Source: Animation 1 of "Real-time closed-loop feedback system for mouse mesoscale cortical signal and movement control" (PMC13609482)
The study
The authors build an open-source system that images the dorsal cortex of awake, head-fixed, water-restricted mice through a transcranial window. A tone (1-22 kHz) follows activity in chosen cortical regions of interest (ROIs); crossing a threshold within a 30 s trial earns water, delivered 1 s later.

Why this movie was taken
To show cortex-wide activity around successful trials under different task rules. Mice express GCaMP6s (tetO-GCaMP6s x CAMK-tTA). Maps are trial averages of ΔF/F0 (red above zero, blue below; each panel has its own colour bar), imaged at 15 frames per second. Squares mark target ROIs; L and R are hemispheres. Single-ROI rules: A, M1_L (primary motor); B, V1_L (primary visual); C, M1_L again. Two-ROI difference rules, first minus second: D, HL_L - HL_R (sensory hindlimb); E, BC_L - HL_L (barrel cortex, hindlimb); F, BC_L - BC_R. The printed clock runs from -3.00 to 2.93 s, centred on success; whether zero is threshold crossing or water delivery is not stated. Mouse, training day and spatial scale are not given.

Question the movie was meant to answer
How does activity in the target ROIs and across the rest of the dorsal cortex behave around success under each rule?

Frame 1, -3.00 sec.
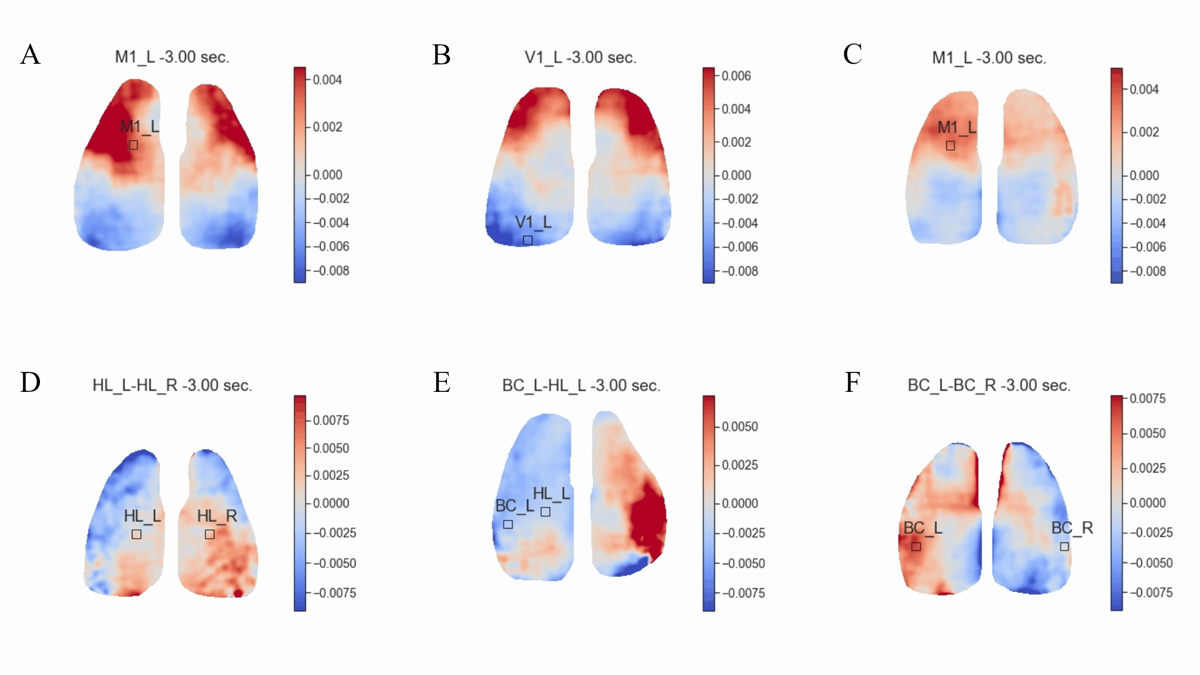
The system is the dorsal cortex of an awake mouse: motor areas at the front, limb and whisker (barrel) somatosensory areas in the middle and at the side, visual areas at the back. Excitatory neurons carry GCaMP6s, which brightens when spiking lets calcium in, so each map reports summed population activity, smoothed by the sensor's slow decay. In other work, ongoing activity in the two hemispheres is largely bilateral, probably in part through callosal connections (PMC6510533). The tone lets the mouse hear its own cortical activity, and water reinforces whatever raised it. A difference rule requires two regions to separate.

Three seconds before success, every map averages almost exactly zero across the window, so the cortex-wide signal has probably been removed. Below zero then means less active than the rest, not necessarily suppressed. In A and B, frontal-lateral cortex is above zero on both sides and posterior cortex below, with V1_L itself low; C shows a weaker version. This shared pattern could reflect licking or other movement left from earlier behaviour, but no behaviour is shown. The difference-rule maps are more lopsided: HL_L is near zero with HL_R slightly higher, E has strong activity in right lateral cortex while both left targets are low, and in F BC_L already exceeds BC_R. The sharp midline edges in F are probably vessel or motion signal.

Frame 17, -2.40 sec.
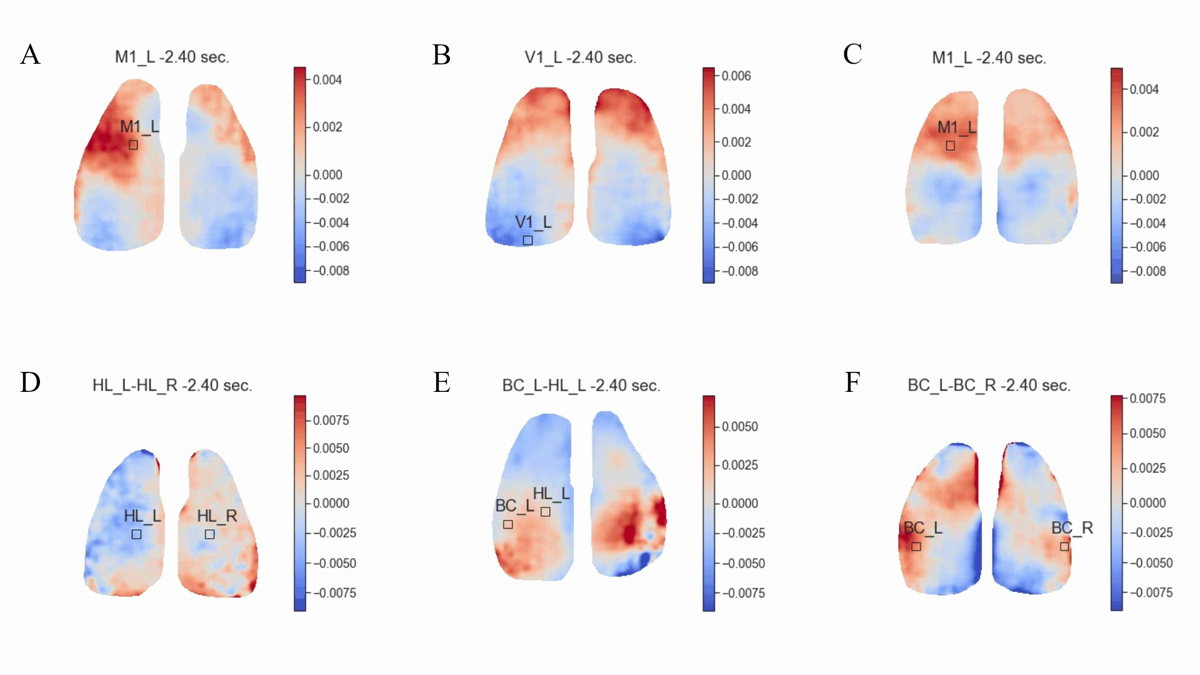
In A, an earlier bilateral frontal event is fading, leaving activity lopsided toward the left. Right frontal-lateral cortex falls steadily to weakly positive, while left cortex at and lateral to M1_L stays high and the posterior deficit shrinks. A smooth decline over 0.6 s fits GCaMP6s decaying after spiking subsides. Left neurons may still be firing or may have started higher, since the colour scale was saturated there. B fades more symmetrically, with V1_L still below zero, and C barely changes, so the single-ROI targets are not yet building toward threshold.

The difference rules diverge. In D, HL_L drops below zero while HL_R stays near it, opposite to what is rewarded. In E, the strong right lateral activity breaks into smaller foci as left posterior-lateral cortex rises, carrying BC_L just above zero with HL_L near it. In F, BC_R climbs to about zero or slightly above, narrowing BC_L's lead. These are probably ongoing fluctuations that survive averaging, perhaps movement-related.

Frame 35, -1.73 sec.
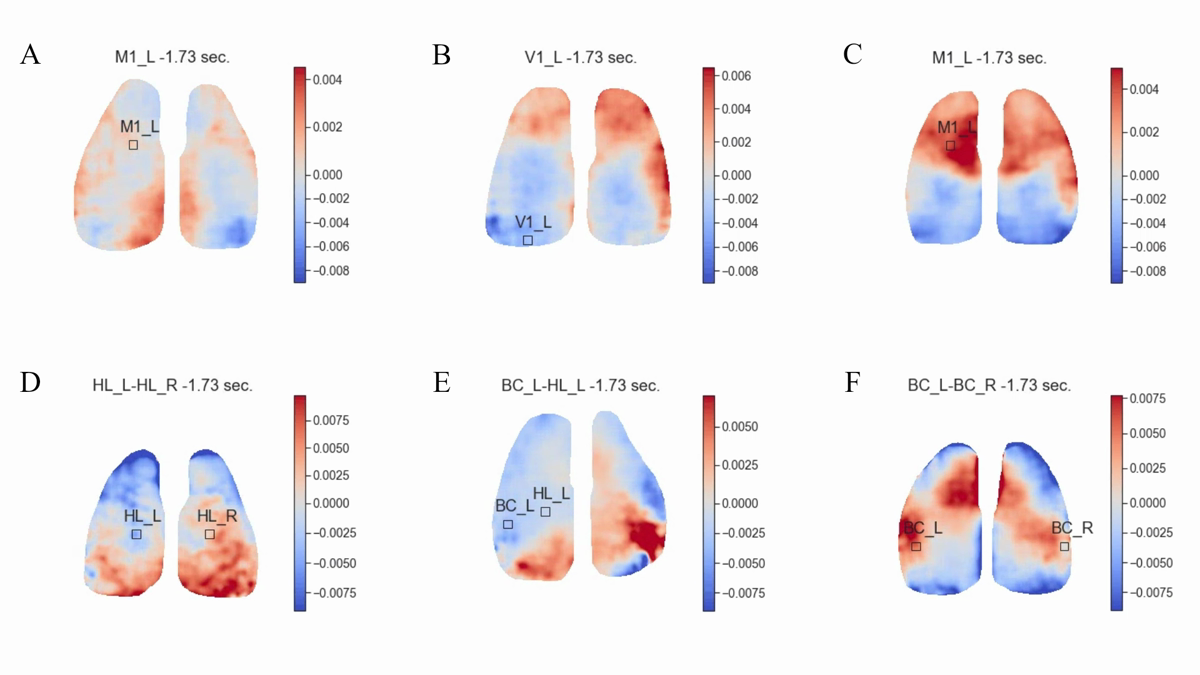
In C, motor cortex begins a build-up in the rewarded direction. Activity around M1_L rises, fastest over the last few tenths of a second, and its peak, just behind and medial to the target, now saturates the scale. Right motor and lateral cortex rise more weakly while posterior cortex falls, so the recruitment is bilateral with a left bias. Movement preparation or learned modulation of M1_L could both cause this. Under the same rule in A, M1_L instead decays to about zero, which favours a higher starting point on the left over continued firing there. In B, V1_L becomes less negative but stays below zero.

In D, posterior cortex rises on both sides and HL_R climbs above HL_L, still opposite to the rule. In E, BC_L drops below zero with HL_L, losing its small lead, while the strong right activity shifts laterally. In F, BC_L stays high over a weakly positive BC_R as medial frontal cortex rises bilaterally, so the target difference coexists with shared frontal activity.

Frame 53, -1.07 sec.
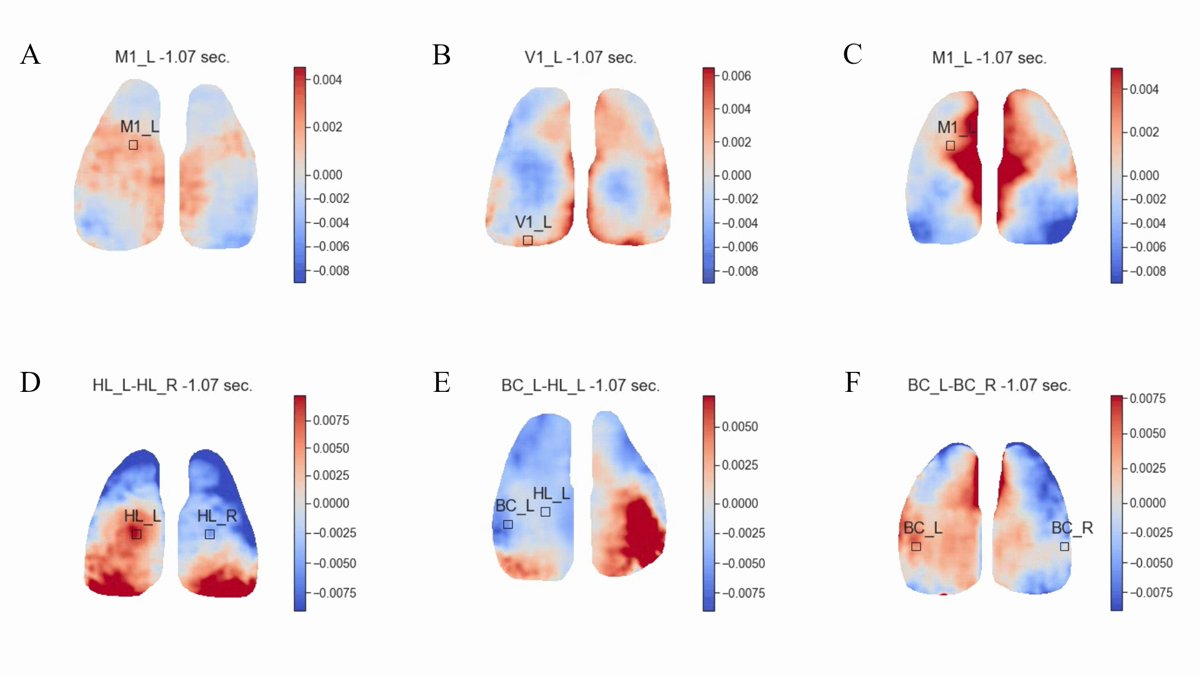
In D, hindlimb cortex reverses into the rewarded pattern. HL_L climbs from below zero to a focal peak at the top of the scale while HL_R falls to about -0.5%, with their order swapping near -1.4 s. Posterior cortex rises on both sides as frontal cortex falls, so shared activity continues but the hindlimb areas separate. A signal common to both areas cannot create this difference, so callosal coupling does not force matching areas together; one-sided hindlimb movement or learned modulation could drive the split. If zero marks water delivery, a threshold crossing would fall near -1 s, as this timing suggests.

In C, the M1_L build-up does not last: activity gathers along the midline of both hemispheres, leaving M1_L weakly positive. The band runs from frontal cortex well into posterior cortex, so it probably includes medial motor and retrosplenial areas, though midline vessels could contribute. M1_L in A and V1_L in B edge above zero; B's rise hugs the posterior and midline borders, where vessel signal could also contribute.

In E, right lateral cortex strengthens while BC_L falls below HL_L, against the rule. In F, BC_L weakens but BC_R drops to about zero or below, preserving the difference as the medial frontal activity narrows.

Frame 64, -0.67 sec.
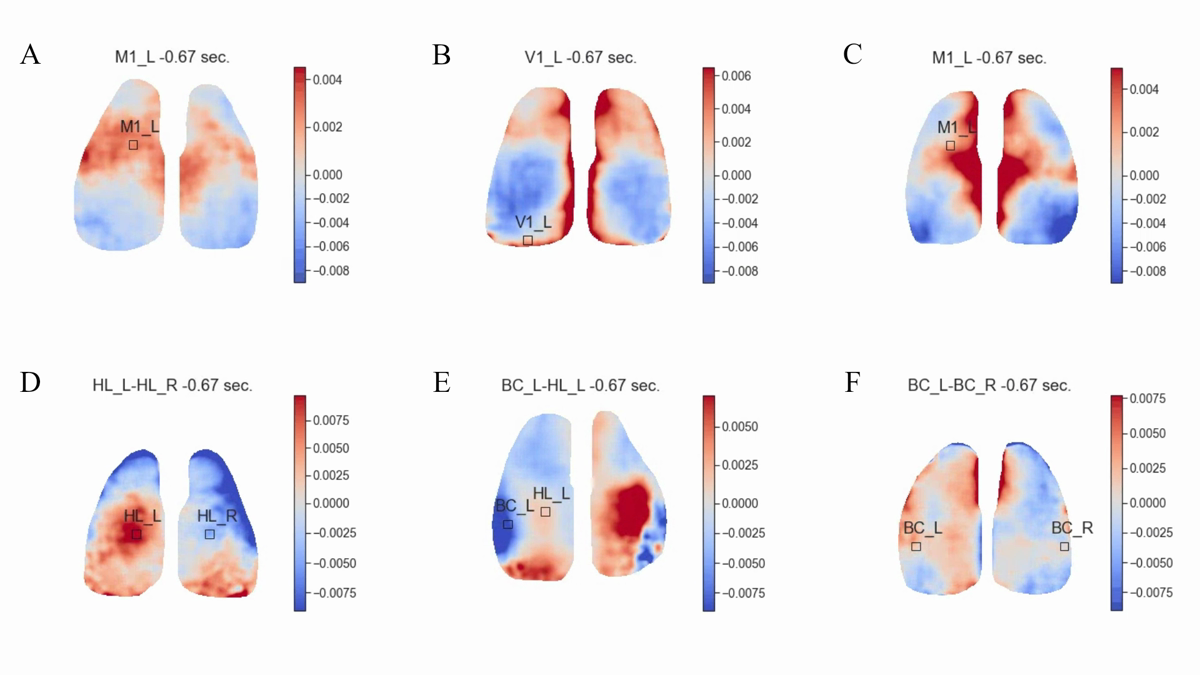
Target activity now moves in different directions under different rules. In D, the hindlimb split reaches its widest point near -0.87 s: HL_L is held at the top of the scale as its focus enlarges, while HL_R bottoms at about -0.6% and then starts back toward zero. The posterior activity shared by both hemispheres fades over the same interval, so the hindlimb difference outlasts the shared event, as expected if separate inputs drive the two.

In E, BC_L sinks to the bottom of the scale with neighbouring lateral cortex while HL_L edges above zero, making the rewarded difference more negative. This weakens the earlier suggestion that crossings fall near -1 s, at least for E. Right cortex keeps a strong central focus, but its lateral edge breaks into fine positive and negative patches, more likely vessel or motion signal than neural activity. In F, BC_L decays to weakly positive, shrinking its lead over BC_R.

In A, frontal cortex rises bilaterally around M1_L as posterior cortex falls, a new recruitment probably linked to movement. B shows a similar bilateral split, with V1_L barely positive beside the brightening border. C largely holds its medial pattern.

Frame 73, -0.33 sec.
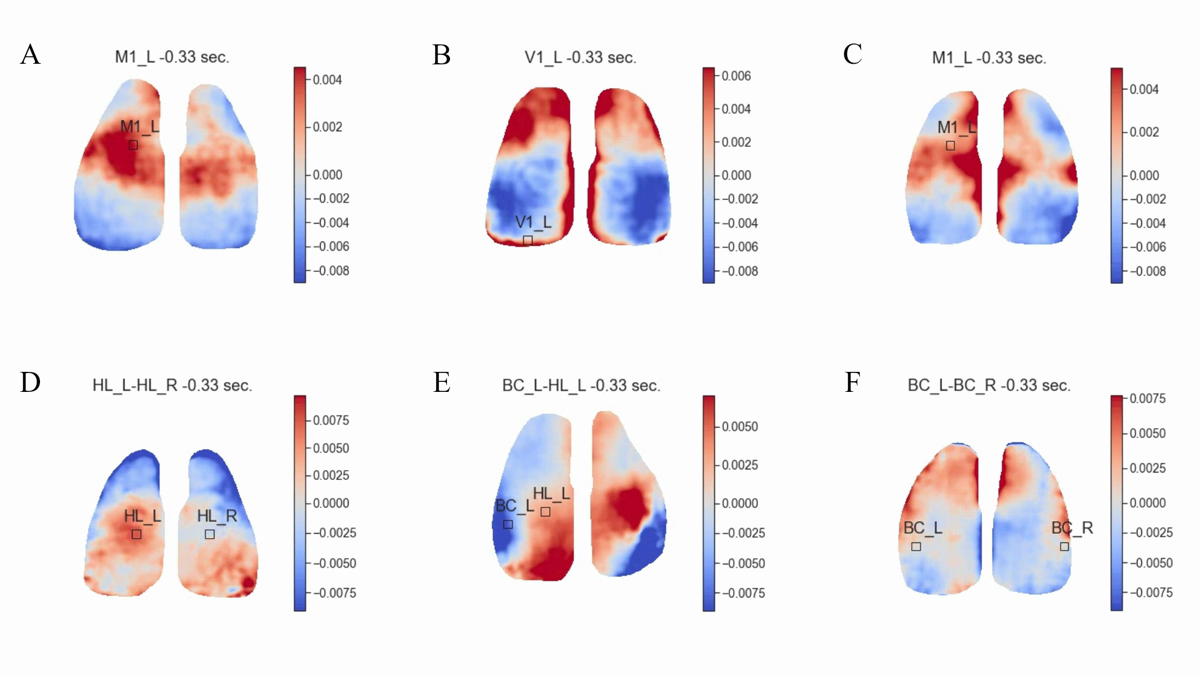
In A, the motor cortex builds a left-biased peak in the rewarded direction. M1_L and the cortex just lateral to it climb to the top of the scale, while right sensorimotor cortex rises less and posterior cortex falls. Shared movement-related drive plus extra left recruitment, through learning or a one-sided movement, could produce this. In B, a left frontal-lateral focus grows fastest as posterior-lateral cortex sinks, especially on the right. V1_L brightens only within a thin border rim, so its rise may be partly vessel or motion signal. In C, medial activity shrinks as lateral cortex strengthens.

In D, HL_L fades while HL_R returns to about zero, so the split is closing but still wide. In E, medial and posterior left cortex rises with HL_L while BC_L stays at the floor, still against the rule. The patchy right lateral edge becomes a broad low zone partly mirroring the left, so lateral cortex falling behind the rest of the cortex on both sides now seems more plausible than purely local artifact. In F, BC_L's lead is essentially lost as frontal cortex rises bilaterally.

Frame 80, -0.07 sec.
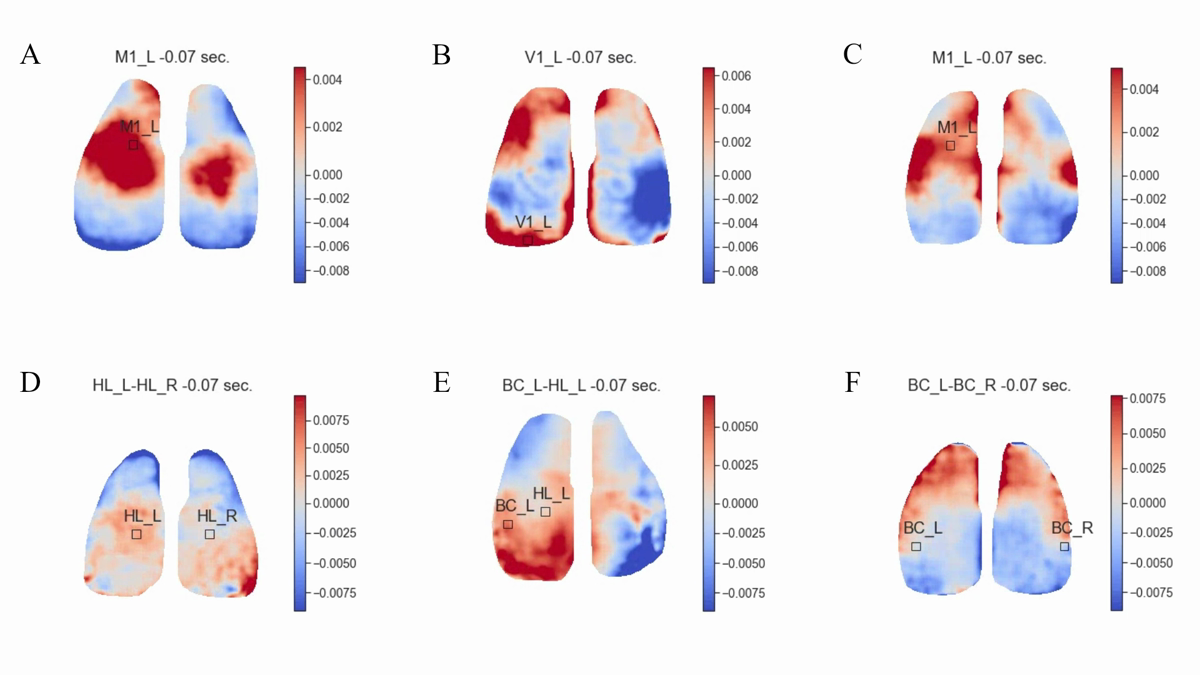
The target regions in A, B and E are now recruited in the rewarded direction as zero approaches. In E, left barrel cortex reverses fastest: BC_L climbs from the bottom of the scale to about 0.5% while HL_L slips from 0.3% to about 0.1%, so BC_L overtakes it between -0.13 and -0.07 s and is clearly ahead. A rise this steep in a trial average must be closely time-locked to success. New spiking, perhaps from whisker movement, is the simplest driver; the preceding low need not have been suppression, since the map shows activity relative to the rest of cortex. The right central focus collapses over the same 0.26 s, quick for GCaMP6s decay, so blood-volume or motion signal may contribute.

In B, activity spreads inward from the left posterior border and V1_L saturates, with no match on the right. This makes visual cortex firing more plausible than the earlier rim suggested. In A, the M1_L peak broadens and a smaller right focus strengthens; in C, activity shifts laterally and M1_L, on its edge, rises modestly.

In D, HL_L keeps fading, and F's frontal rise leaves BC_L and BC_R nearly equal. The late rises in A, B and E favour zero as threshold crossing, but D does not fit.

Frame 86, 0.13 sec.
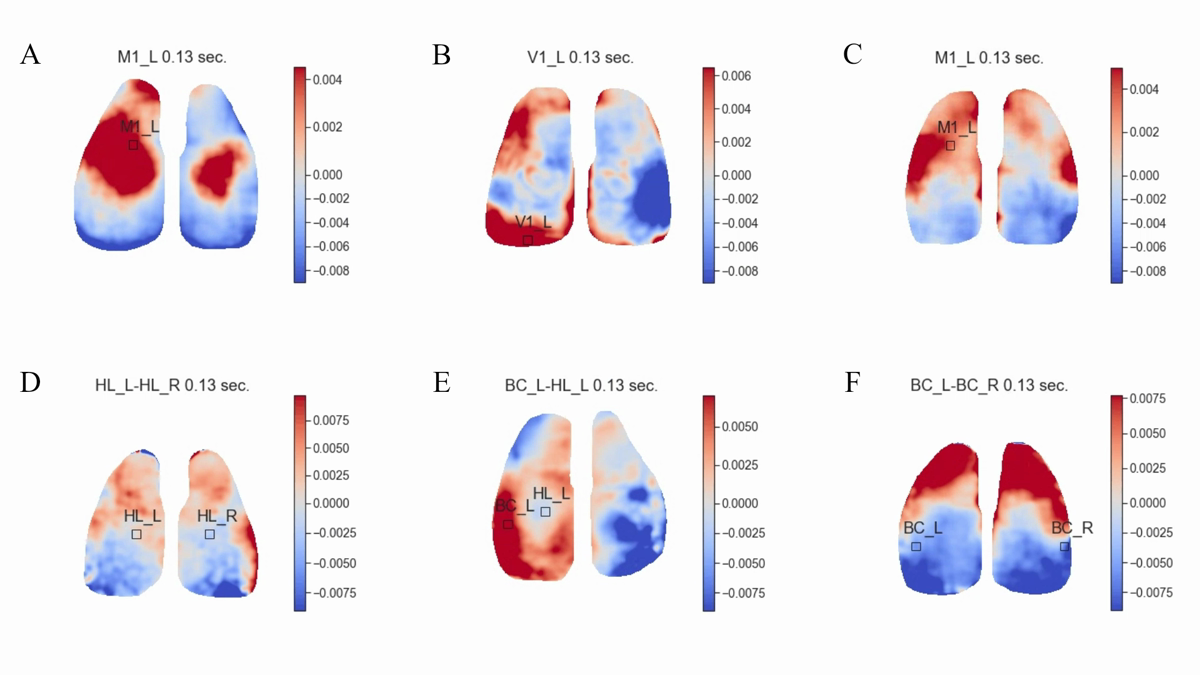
In D and F, a bilateral front-to-back shift overtakes the target difference. In F, frontal cortex surges to the top of the scale, mostly after zero, while posterior cortex sinks; BC_L and BC_R fall together to about -0.6%, leaving no rewarded difference. D makes a weaker version, with frontal cortex turning from negative to positive as posterior cortex reverses, HL_L reaching zero and HL_R falling slightly below it. Licking or a response to a reward cue could drive this, though neither is shown. Because each map averages near zero across the window, a strong frontal rise would by itself push other areas below zero, so the posterior fall need not be lost spiking; blood-volume or motion signal may add to it.

In E, the regions now separate as rewarded: BC_L climbs to saturation with left lateral cortex while HL_L slips just below zero. In B, activity spreads further inward around V1_L, strengthening the case for neuronal recruitment. A's bilateral, left-biased M1 peak broadens slightly; C's M1_L stays moderately positive.

E still favours zero as crossing, whereas D and F, with their differences about a second earlier, better fit water delivery.

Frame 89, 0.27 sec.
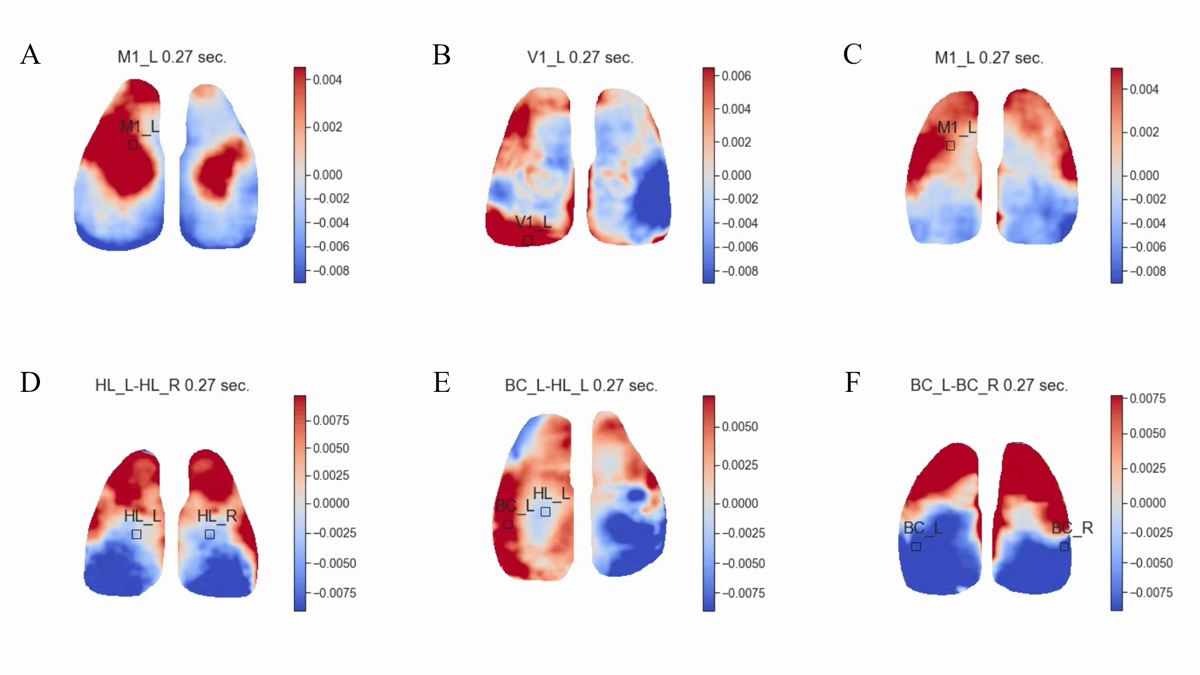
In D, frontal cortex is now recruited as strongly as in F. Both frontal poles climb from weakly positive to the top of the scale within 0.13 s as posterior cortex drops to the floor, and HL_L and HL_R end about 0.3-0.4% below zero with no clear difference. F's posterior fall also deepens, taking both BC_L and BC_R to the floor. The same pattern under two rules, with F leading by a fraction of a second, points to a shared event rather than target control. Licking is a plausible cause, since in other work tongue-jaw motor cortex encodes lick direction and is needed for contralateral licking (PMC6859494). The posterior drop is fast for GCaMP6s decay or blood-volume change, so removal of the cortex-wide signal probably exaggerates it, and brain motion may too.

C shows a milder frontal rise with M1_L holding at its highest level around zero. In E, right frontal cortex also rises, but BC_L stays saturated above a slightly negative HL_L, preserving the rewarded difference. B barely changes. In A, left frontal-lateral cortex fills in and right frontal cortex starts to recover, a mild start of the same shift, while M1_L stays saturated.

